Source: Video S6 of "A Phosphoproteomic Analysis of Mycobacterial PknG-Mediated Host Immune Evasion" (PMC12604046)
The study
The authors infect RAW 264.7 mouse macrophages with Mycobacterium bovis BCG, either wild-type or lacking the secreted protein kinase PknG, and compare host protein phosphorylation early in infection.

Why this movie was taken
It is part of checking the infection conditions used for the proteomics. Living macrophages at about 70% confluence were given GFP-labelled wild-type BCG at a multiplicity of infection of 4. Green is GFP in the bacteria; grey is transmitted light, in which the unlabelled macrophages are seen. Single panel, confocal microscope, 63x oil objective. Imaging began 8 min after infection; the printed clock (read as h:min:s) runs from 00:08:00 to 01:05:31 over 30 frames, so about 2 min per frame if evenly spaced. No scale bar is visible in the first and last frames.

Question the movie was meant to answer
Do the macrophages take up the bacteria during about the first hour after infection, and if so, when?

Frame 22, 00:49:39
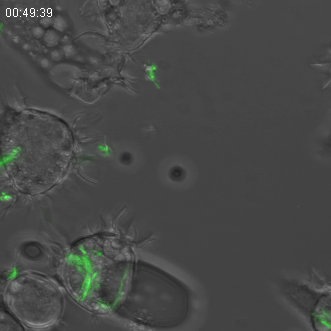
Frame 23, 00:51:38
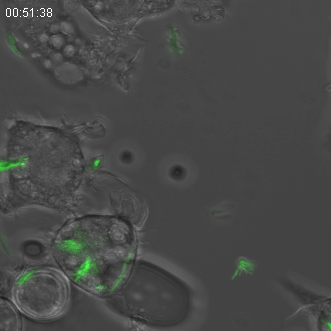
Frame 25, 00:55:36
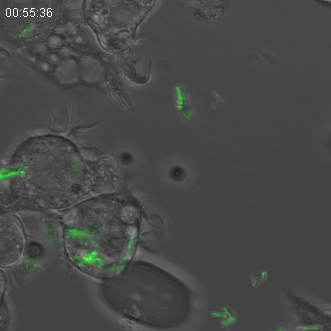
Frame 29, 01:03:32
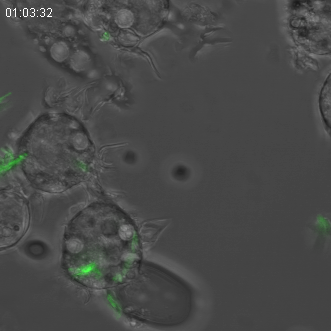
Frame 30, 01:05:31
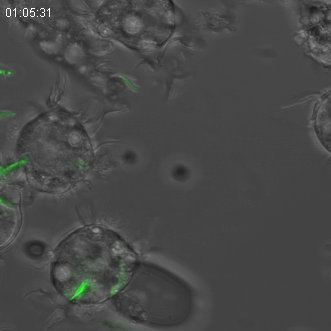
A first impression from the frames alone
The stalled bundle seems to pivot, its inner tip following the cell one way and then back. Seen: the bundle's slope flattens from 47:40-49:39 to about 53:37-59:34, then steepens again by 1:03:32-1:05:31. Its inner tip moves toward the vacuolated neighbour and partly back, roughly in step with the cell body, while the small round bodies stay still. Across the margin, however, the tip hardly advances. Earlier notes called the tip stationary and read the bundle as simply not cargo. Inference: the cell may grip the inner end while the outer end is held by glass or by cells out of view, a mechanical tug-of-war that could stall phagocytic closure. Aggregate anchorage, not only length, could then limit uptake.

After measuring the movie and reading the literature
Bacterial bundle swings with cell, then loses overlap
In one macrophage, a long bundle of BCG bacteria poking into the cell's outline swings up and down as the cell moves, and when the cell draws away the bundle's inner end does not follow, so less of it lies within the cell's outline; what holds the bundle, if anything, was not seen.

What cannot be tested comes first. The bundle's outer end lies outside the picture, and there is no membrane label, z-stack or release test. Whether the cell grips the bundle, whether anything holds the far end, and whether that stops uptake are all untested. The one test I could run, whether the pivot belongs to the surroundings or to the cell, did not decide.

What is seen, in 1 bundle and 1 cell over 10 frames, is this. A BCG bundle crossing the edge of the left-hand macrophage flattens from about 48 to 9 degrees between frames 21 and 25, then steepens to 25-34 degrees by frames 28-30. The fixed round body moves by only a few pixels. The tip's height follows the cell's: r = 0.86, frame-to-frame changes r = 0.82, p = 0.007 with hand-read cell bounds, surviving added reading error. An automated outline gave a weaker, non-significant coupling of changes (r = 0.51, p = 0.16). Sideways there is no coupling. As the cell's left edge retracts, the tip stays put and the length inside the outline falls from about 11-18 px in frames 23-26 to about 5-12 px in frames 27-30. So the reader's "stalled" is better put as losing overlap.

The bundle axes nearly converge at a point outside the cell and beyond the image. In S5 a margin-crossing bundle turned about a point near its cell's centre and appears inside by frame 24; in S3 a bundle touching two cells ended inside one, again pivoting within it. Thus 1 of 3 such bundles has an outside pivot, and 0 of 5 other movies repeat it. Two of three swing and are still taken up, so swinging does not itself mark a failed uptake.

Several measurements go against an anchor: a cell-fixed point fits nearly as well (3.2 against 2.7 px), cell height alone predicts the angle about as well as the anchored model (6.3 against 5.8 degrees), the tip's path centres elsewhere, and the pivot measure failed on another bundle (rms 19 px). I put some outer restraint at 45%, and restraint as cause of the stall at 12%. Carriage with drag, or a bundle lying over or under the cell, remains open.

The passages read and Figure 1 report only uptake. The nearest paper opened describes macrophages folding fungal hyphae; resistance from surface adhesion and reorientation of filaments are also known. What remains is one modest instance in mycobacteria.

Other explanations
1. Passive carriage (35%): the near end lies in or against the cell and is swept by cell movement and shape change, with only drag outside. For: cell y alone predicts the angle nearly as well; the cell-fixed point fits nearly as well; swinging occurs in S5 without a visible anchor. Against: the tip does not follow the cell sideways, and overlap is lost.
2. Bundle over or under the cell rather than in a cup (25%, compatible with the main reading and rival 1). For: single optical plane, no membrane label. Against, weakly: bundle tip and cell texture are in focus together and the margin looks interrupted at entry.
3. Cell rounding or retraction alone reduces overlap (30%, overlaps with 1). For: the cell looks rounder in frames 28-30. Neither needs an anchor.
4. Whole-cell rotation (10%). For: bundles turn about points inside cells in S3 and S5. Against: axes here converge outside the cell, though by extrapolation.
5. Drift, focus or display artefact (<3%): fiducials are stable and the forked tip stays recognisable.

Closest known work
Nearest opened: PMC8053999 (passages): macrophages fold long Candida hyphae by force on the internalised part, related to cell motility. Same: a phagocyte moves a long, incompletely enclosed target. Differs: fungus, folding not swinging. Left as new: one mycobacterial bundle swinging with the cell and losing overlap.
PMC3791455 (opened, passages): surface-bound E. coli; filopodia alone did not displace them, a lamellipodium lifted them. Same: outer adhesion resists uptake. Differs: single rods on a coated surface.
PMC11410268 (opened, passages): length is a major contributor to engulfment of UPEC filaments; reports partial internalisation and cites Legionella filament work in which reorienting to find the pole delays uptake. Differs: no outer pivot.
PMC5047892 (opened, passages): macrophages engulf large M. abscessus clumps by 3 h. PMC5319838 (opened, passages): live imaging of Mtb aggregates in human macrophages. No pivoting in the passages read.
PMC5524727: abstract only, unphagocytosable cord-like structures.
PMC3871431 (filamentous Legionella): attempted, not in the open collection. Moller 'race to the pole': cited in PMC11410268; my search did not return it. These two may be closer than anything I could open.

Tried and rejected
Automated circle fits to the cell margin were poor in several frames; replaced by hand-read bounds, which gave the stronger correlation, so both are reported. Early fiducial centroids in a check failed; redone in a check. Tip-path circle (13, 160) disagrees with the axis pivot. The right-hand cell of S6 gave no usable pivot (rms 19 px). Pivot fixed to the surroundings against pivot fixed to the cell did not discriminate (2.7 against 3.2 px; in S5 1.75 against 1.48 px). Edge-step lengths in frames 21-22 are unusable. Videos S2 and S4 were not opened (limit of five).

